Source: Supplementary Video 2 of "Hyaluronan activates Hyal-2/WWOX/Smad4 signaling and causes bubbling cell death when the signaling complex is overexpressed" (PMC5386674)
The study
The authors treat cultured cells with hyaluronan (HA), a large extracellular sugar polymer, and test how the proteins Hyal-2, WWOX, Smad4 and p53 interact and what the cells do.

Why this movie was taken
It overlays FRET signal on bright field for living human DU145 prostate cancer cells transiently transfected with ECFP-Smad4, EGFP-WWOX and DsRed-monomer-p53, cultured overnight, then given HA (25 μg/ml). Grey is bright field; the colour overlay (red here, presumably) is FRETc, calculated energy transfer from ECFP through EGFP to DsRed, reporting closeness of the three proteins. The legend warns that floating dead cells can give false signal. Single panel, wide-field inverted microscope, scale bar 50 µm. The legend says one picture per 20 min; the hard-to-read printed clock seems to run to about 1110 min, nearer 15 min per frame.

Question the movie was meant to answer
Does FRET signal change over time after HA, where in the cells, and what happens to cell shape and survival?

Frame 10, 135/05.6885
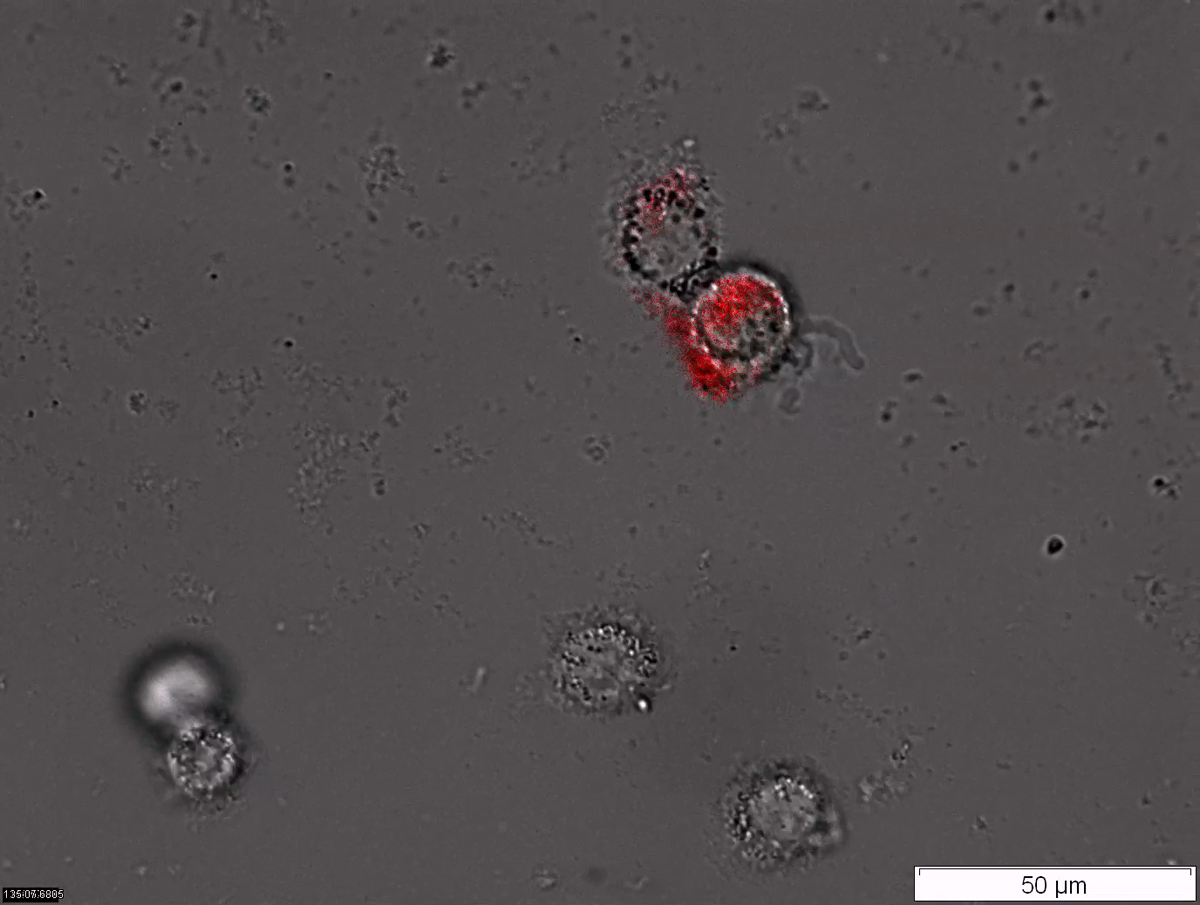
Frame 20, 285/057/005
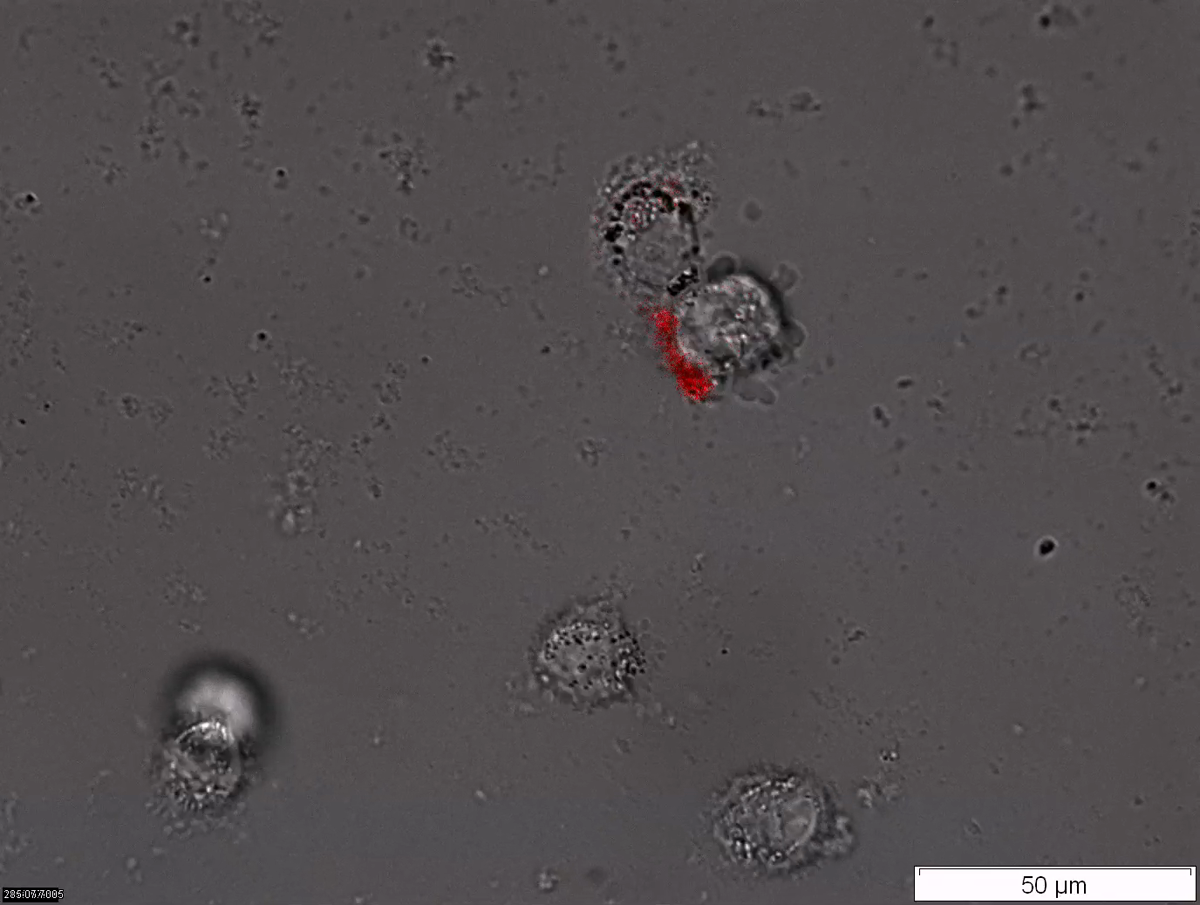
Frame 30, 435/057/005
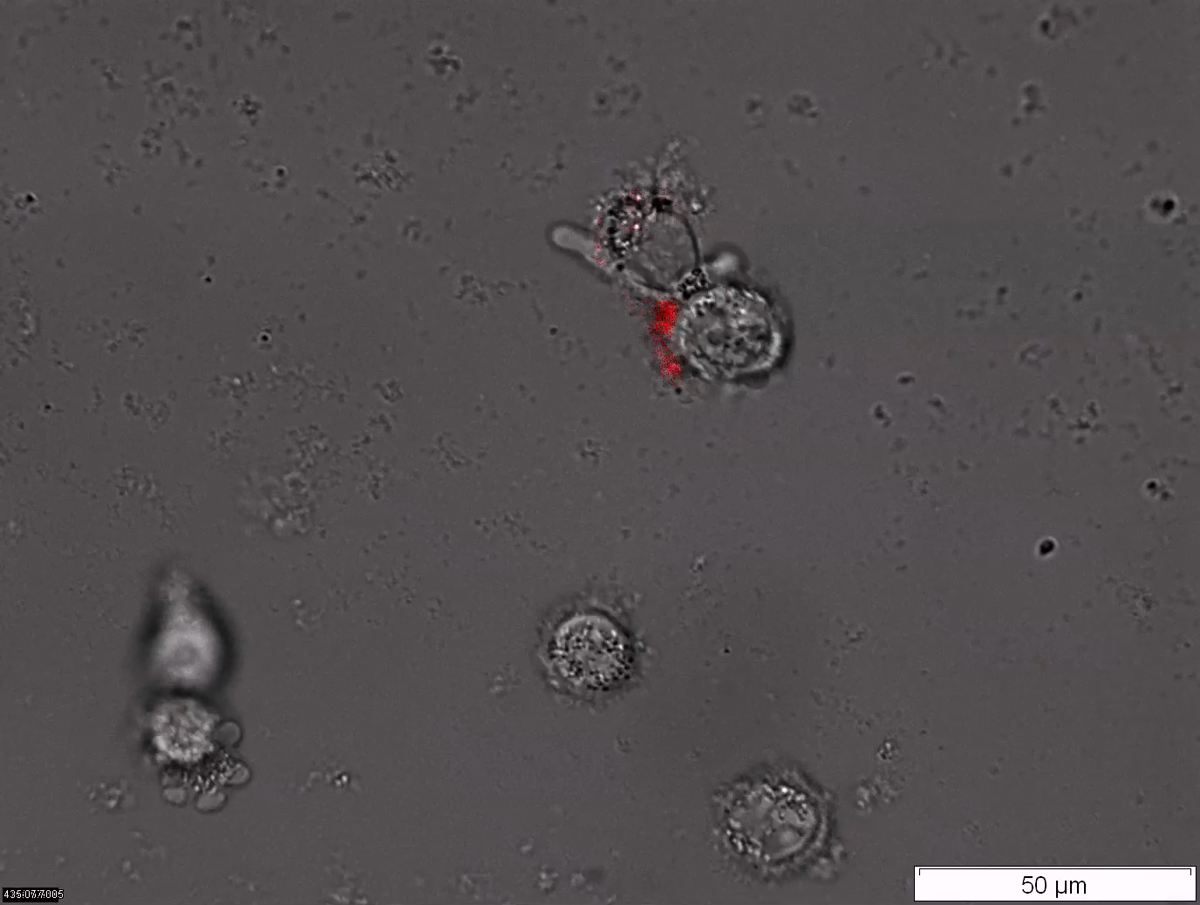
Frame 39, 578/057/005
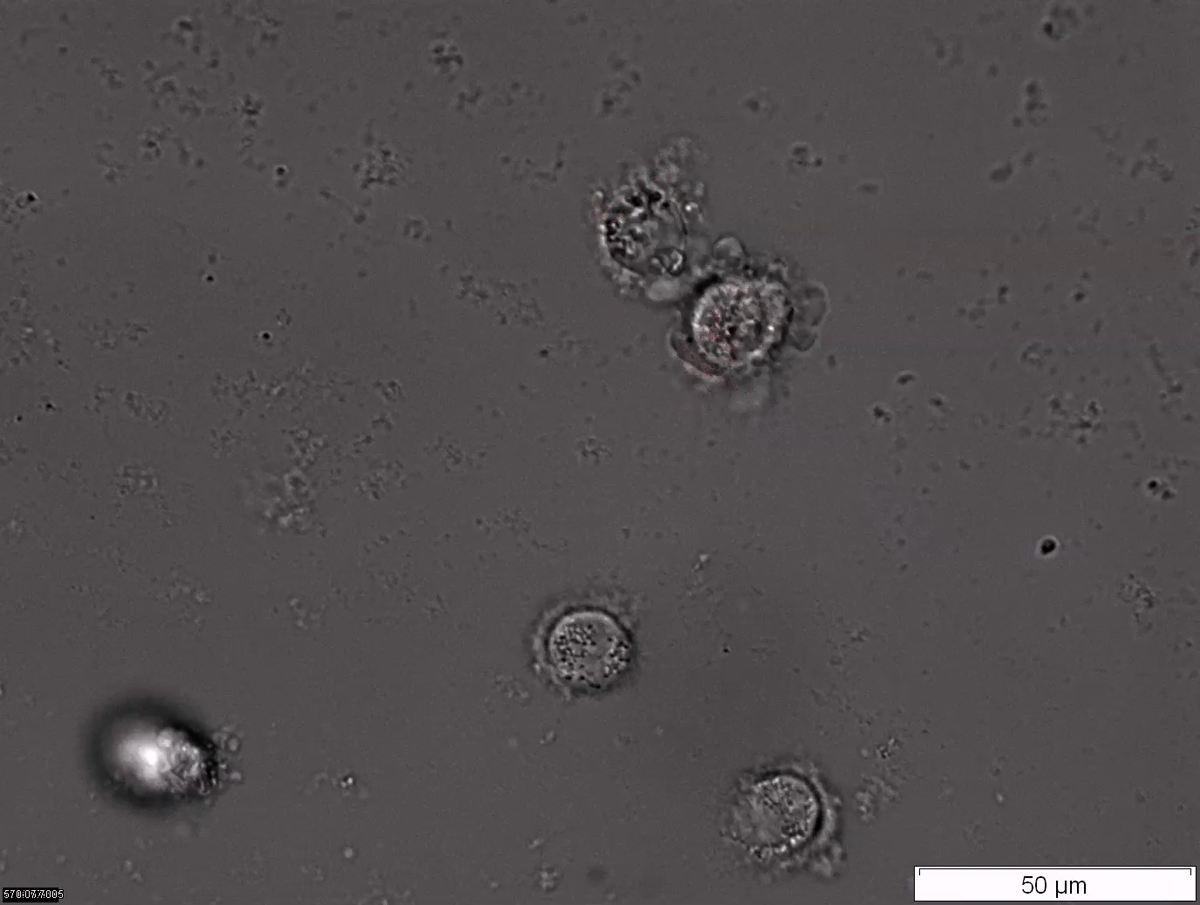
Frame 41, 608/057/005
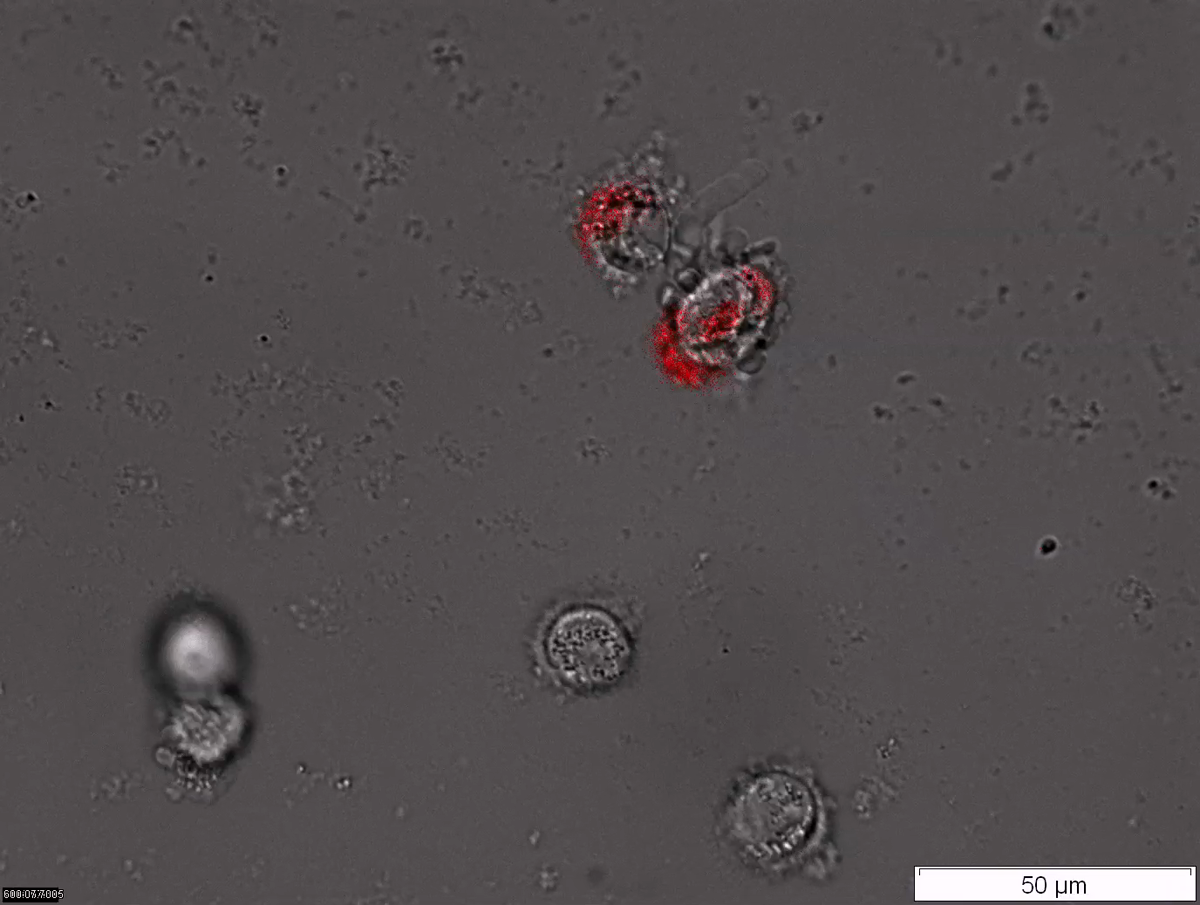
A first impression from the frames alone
Several separate cells round up or bleb in the same window, with or without FRETc. Frames: at frames 20-22 the attached stacked cell has a broad, spiky footprint and the formerly linked cell is granular-edged. By frames 24-26 the attached cell is compact, then carries clear blebs through frame 36, and the formerly linked cell becomes rounder. In the same hours the larger FRETc-positive cell deforms and a clear finger appears beside the smaller one. Inference: separated cells changing together at about 345-435 min suggest a shared cue, such as medium, temperature, light dose, a soluble signal or a late hyaluronan effect. Because two of these cells lack detectable FRETc, the cue need not act through detectable complexes. The time is close to the shared FRETc low at about 420-510 min, so shape change could alter the FRETc readout. Few cells make coincidence possible.

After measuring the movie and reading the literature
Cells change shape, but synchrony is unproven
Two of five cells in this film round up or bubble at about 5 to 7 hours, but the others change earlier or later, so the apparent synchrony is no stronger than chance could give with so few cells.

What cannot be tested comes first. The supplement has no bright-field movie without hyaluronan, without transfection or without illumination, and this field holds five assessable cells. A shared cue can be neither proved nor assigned a cause.

The first reader saw separate prostate cancer cells round up or bleb at about 345-435 min. For 2 of 5 cells this is there. The attached stacked cell is broad and granular until frame 22, compact at 24-25, and from frame 26 leaves a granular patch with round blebs. The formerly linked cell gains a smoother, brighter rim and loses about 10-15% of its footprint.

The other three do not begin in the window. The lower-right cell has its best step at frame 33, just outside. The larger FRETc-positive cell blebs from frames 4-6. The smaller one compacts at about 37-47, and the fingers near it probably belong to its neighbour. Even the two that fit are imperfect: one is a slow ramp, and the other had been compact at frames 7-11.

Five random onsets put at least three in some window this long 46% of the time. Had frames 20-32 been named in advance, three would occur only 4% of the time and two 21%. The window was picked after looking, so the first figure is fairer.

Video 6 is the only other bright-field merge. By eye, a left cell rounds at frames 2-5 and a lower cell is compact by about frame 8, but an upper group retracts at about frames 23-40. That group speaks against my reading and keeps a weak shared trend possible.

The film has a compression-like refresh at frame 25, one of a series every twelve frames. It does not create changes that are large, gradual and lasting. The FRETc link is poor: many blank merge frames carry full signal in Video 1, and the true lows at frames 29 and 33 reverse within a frame or two. The paper plots them in Fig 7A.

The paper reports blebbing from about 1.5 h without death, and Fig 7H shows it on the larger cell. Two later reviews repeat this.

I judge scattered, unsynchronised changes about 75% likely. What is seen is the timing; cause and independence are untested. One caution remains: three cells with little FRETc also change shape, though only one blebs clearly, so blebbing here is not proof of the protein complex.

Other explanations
1. Shared cue (temperature, medium, light, soluble signal, late HA effect): about 15%. For: A and B overlap, C soon after, and one Video 6 group changes at a similar clock time. Against: D and E do not fit; no common step; 3 of 4 Video 6 units begin outside. Its cause could not be assigned here.
2. B and C changing alike because they were linked (thin bridge, frames 1-4): about 10%, n=1 pair. It would make them one event rather than two and further weaken the cluster.
3. Focus or compression artefact as main cause: under 5%. A refresh falls at frame 25 and the tint patch at 13-24, but cell changes are large, gradual and persist.
4. Shape change drives the FRETc low: under 5%. In Video 1 bright pixels at frames 28-34 are 4228, 71, 2095, 4012, 3135, 298, 3485: abrupt and quickly reversed, with no matching reversible shape change. Frames 26, 39, 45, 48, 53, 60, 66, 72, 74 are blank or nearly so in the merge but full in Video 1, so merge or display faults.
Rivals 2 and 4 are not exclusive of the main reading.

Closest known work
PMC5386674 (opened, source): same movie; blebbing without death from 1.5 h in Smad4/WWOX/p53 cells. Differs: says nothing found about FRETc-weak cells or shared timing.
PMC5864757 (passages opened; nearest other paper): re-presents these data, ties blebbing to FRETc rising after 7 h, mechanism unknown; no synchrony.
PMC5138198 (passages opened): review with the same claim.
PMC4480731 (abstract in search only): bubbling death, one bubble per cell, unlike multiple surface blebs here.
PMC10620154 (abstract in search only): imaging light alone disturbs mitosis; a possible uncontrolled cause only.
Left as new: only that three FRETc-weak cells here also change shape, with no control.

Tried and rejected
First texture segmentation failed for B (merged debris) and C (cropped edge); replaced by stricter threshold and rim score. Whole-image registration returned zero drift, locked on fixed features; local background gave about 22 px early drift, settled before frame 20. Mask roundness too noisy. Refocus at frame 25 rejected: jump repeats every 12 frames, also in Video 6. No automated bleb count, because the floating cell overlaps A. My first statement that Video 6 had no change in this window was too strong: its upper group does change at about frames 23-40, so the probability was lowered.

